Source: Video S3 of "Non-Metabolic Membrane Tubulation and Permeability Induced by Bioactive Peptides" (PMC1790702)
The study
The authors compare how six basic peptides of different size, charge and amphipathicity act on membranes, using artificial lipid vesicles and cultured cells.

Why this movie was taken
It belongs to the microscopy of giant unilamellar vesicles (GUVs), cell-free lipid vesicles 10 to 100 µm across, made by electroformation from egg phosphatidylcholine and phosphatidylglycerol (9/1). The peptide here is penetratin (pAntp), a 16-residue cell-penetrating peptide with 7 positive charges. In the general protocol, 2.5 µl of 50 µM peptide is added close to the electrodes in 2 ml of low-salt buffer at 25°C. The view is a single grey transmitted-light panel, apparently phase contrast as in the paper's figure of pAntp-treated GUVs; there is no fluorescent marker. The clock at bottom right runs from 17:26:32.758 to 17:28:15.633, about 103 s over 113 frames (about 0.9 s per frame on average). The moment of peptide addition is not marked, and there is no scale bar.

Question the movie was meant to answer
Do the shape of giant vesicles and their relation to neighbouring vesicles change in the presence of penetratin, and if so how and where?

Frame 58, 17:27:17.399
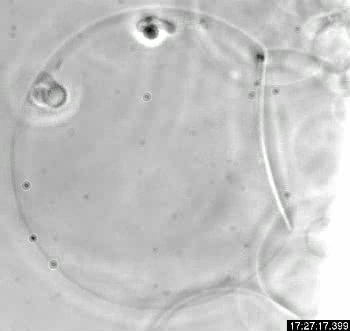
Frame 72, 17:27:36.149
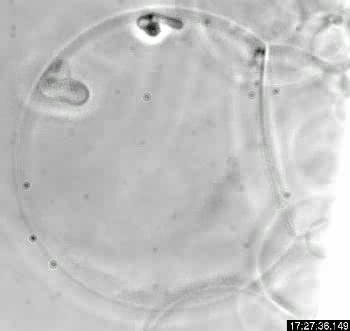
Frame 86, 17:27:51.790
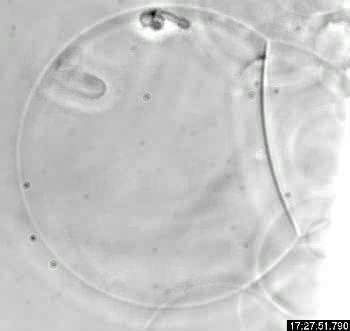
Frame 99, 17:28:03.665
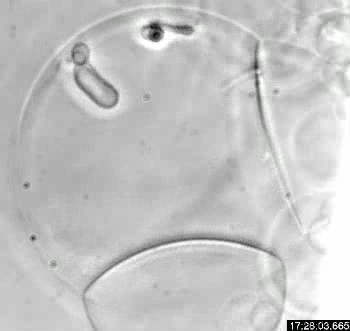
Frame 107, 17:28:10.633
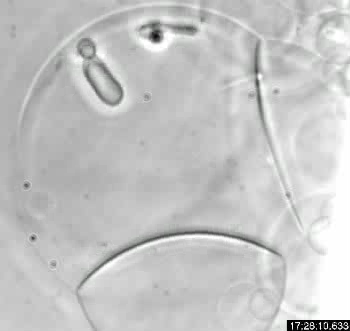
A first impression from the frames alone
Compact flank body becomes an elongated vesicle linked by a narrow neck to a small round one, while the giant vesicle is adhering. Frames: a ring with side compartments (49-65) becomes a bean (68-77). From about frame 90 it resolves into a smooth rod-shaped vesicle with a rounded end, joined at a narrow waist to a small round vesicle. Rough contact-sheet readings give an outline at the end well over twice the projected area of the first loop. Established: spreading adhesion raises tension, and tension normally pulls connected reserves out into the main bilayer. Inference: growth inward against that trend suggests that the body is cut off from the giant membrane's tension, is unfolding hidden lamellae, or is driven by curvature or osmotic imbalance, perhaps from bound penetratin. Refocusing clearly helps reveal the shape at frames 87-93, but the bean had already begun to elongate.

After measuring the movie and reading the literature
Inward membrane bud appears to lengthen into rod
In one giant lipid vesicle treated with penetratin, a small membrane pouch on the inner rim looks longer and rod-like by the end of the movie, which fits the inward tube growth the authors already describe but could partly be a rod turning into view as the focus changes.

The deciding tests cannot be run: the movie has no depth information, no lipid label and no peptide-free partner. What follows concerns one body in one vesicle, with a second rim body as support.

Penetratin makes giant vesicles grow inward tubes and stick together. Here a vesicle flattens against its neighbours while a small body on its free side changes outline. Does that body grow against adhesion-raised tension?

The outline does change, from 28 x 15 px at frame 1 to about 48-52 x 18-19 px. But it does not simply grow from frame 45. It first shortens into a bright-centred ring by frames 20-24, is oval again at 26-31, shows a sharp ring with stacked outlines at 47-58, and lengthens from 32 to 49 px between 62 and 74. Clock gaps exaggerate that jump. After frame 90 little but orientation changes. Focus shifts across the episode. A rod seen end-on and then swung into the plane would produce much of this.

Some evidence favours true growth. The tip advances over frames 56-68 while the focus proxy changes little. A second body at the top of the vesicle lengthens steadily, 24 to 37 px from frame 45 to 88. A third structure, the thin tube at the contact corner, shows no clear net growth by eye, so the count is 2 of 3. Shared timing could also reflect shared focus or a roll. Video S2, same peptide, shows a lengthening tube with a small vesicle at its base, though it too refocuses early. The exact loop-to-rod-and-sphere sequence appears in 0 of 3 other GUV movies; inward tubes or rods appear in 3 of 3.

The tension argument does not hold. As a capsule the extra membrane is about 0.6% of the giant vesicle's area, or 0.4 px in radius, which cannot be seen here (inference). Tension, continuity and volume are unmeasured, so isolation, unfolding lamellae and osmotic imbalance all stay untested. Peptide curvature is the authors' own proposal for tubes in general.

The paper cites this movie for adhesion only, but reports tube enlargement and scores penetratin +++ for large tubes/vesicles. A follow-up repeats penetratin tubes and adhesion. Peptide-free charged vesicles already carry inward buds and tubes, so this body need not be peptide-made.

Verdict: a real change in projection, most likely ordinary inward tube or bud enlargement mixed with rotation and refocusing; one more case of a known kind.

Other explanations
1. Pre-existing rod-and-sphere pair rotating into view while focus moves (about 38% as main cause). For: loop shortens to a ring before lengthening; sharp ring with stacked outlines at 47-58; swing from about 34 to 68 degrees over 90-113 at nearly constant size; in frame 1 the loop is already joined to a half-dome by a dark strand. Against: a second body also lengthens steadily; lobes smooth into a bean. Not excluded.
2. Unfolding of hidden lamellae or compartments (about 20%, overlaps growth). For: inner lines at 47-60. Against: tilt gives similar lines.
3. Body cut off from the giant membrane's tension (about 10%). Untested; it stays against the rim through about frame 88.
4. Osmotic or volume imbalance (under 10%). Untested; Methods give no osmotic step.
5. Pure refocus (about 5%). Against: tip advances at 56-68 with little focus change.
6. Splice or display artefact (under 3%): the clock runs forward in all frames checked.

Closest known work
Nearest: PMC1790702 (opened, source): same peptide, lipid and session type; inward tubes that enlarge, large tubes/vesicles, adhesion. Left as new: only one measured instance of a rim body lengthening in projection during adhesion.
PMC2276244 (opened, passages): penetratin gives tubes, vesicles and adhesion in fluid GUVs including PC/PG 9/1, linked to negative curvature. No single-bud time course in the passages read.
PMC6081385 (opened, passages): peptide-free electroformed DOPC/DOPG vesicles carry inward buds and tubes from leaflet asymmetry even when they look tense; tubes lengthen on deflation. Differs: no peptide, no adhesion. It means this body need not be peptide-made.
PMC5264427 (opened, passages): M1-C protein drives inward tubes in anionic GUVs; different agent.
PMC7432884 (opened, passages): CPP uptake kinetics; no comparable bud growth in passages returned.
PMC8564416 (abstract only): lumenal tubes recruited by tension; opposite direction.

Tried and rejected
Threshold-and-fill traced only the lumen; used for axis only. Hand axes at 111-113 overran the rod (55-57 px), replaced by a check. First top-tail tracker was erratic; the second is consistent for 45-88 and invalid from 90. Distal-tip tracker fails at 64 and 70. Loss of giant-vesicle area by circle fit: too insensitive, and fits after frame 89 drift to 165 px on a faint rim; no claim made. A dark smudge near the upper-left rim stays put as the vesicle drifts past: dust, not a roll marker. Identity of the frame-1 half-dome with the final sphere: lost at 26-45, undecided. S2 as a clean growth control: weakened, since it refocuses at 11-14. Searches 20-22, 27, 31 found no report of this exact event in titles and abstracts of PubMed Central.

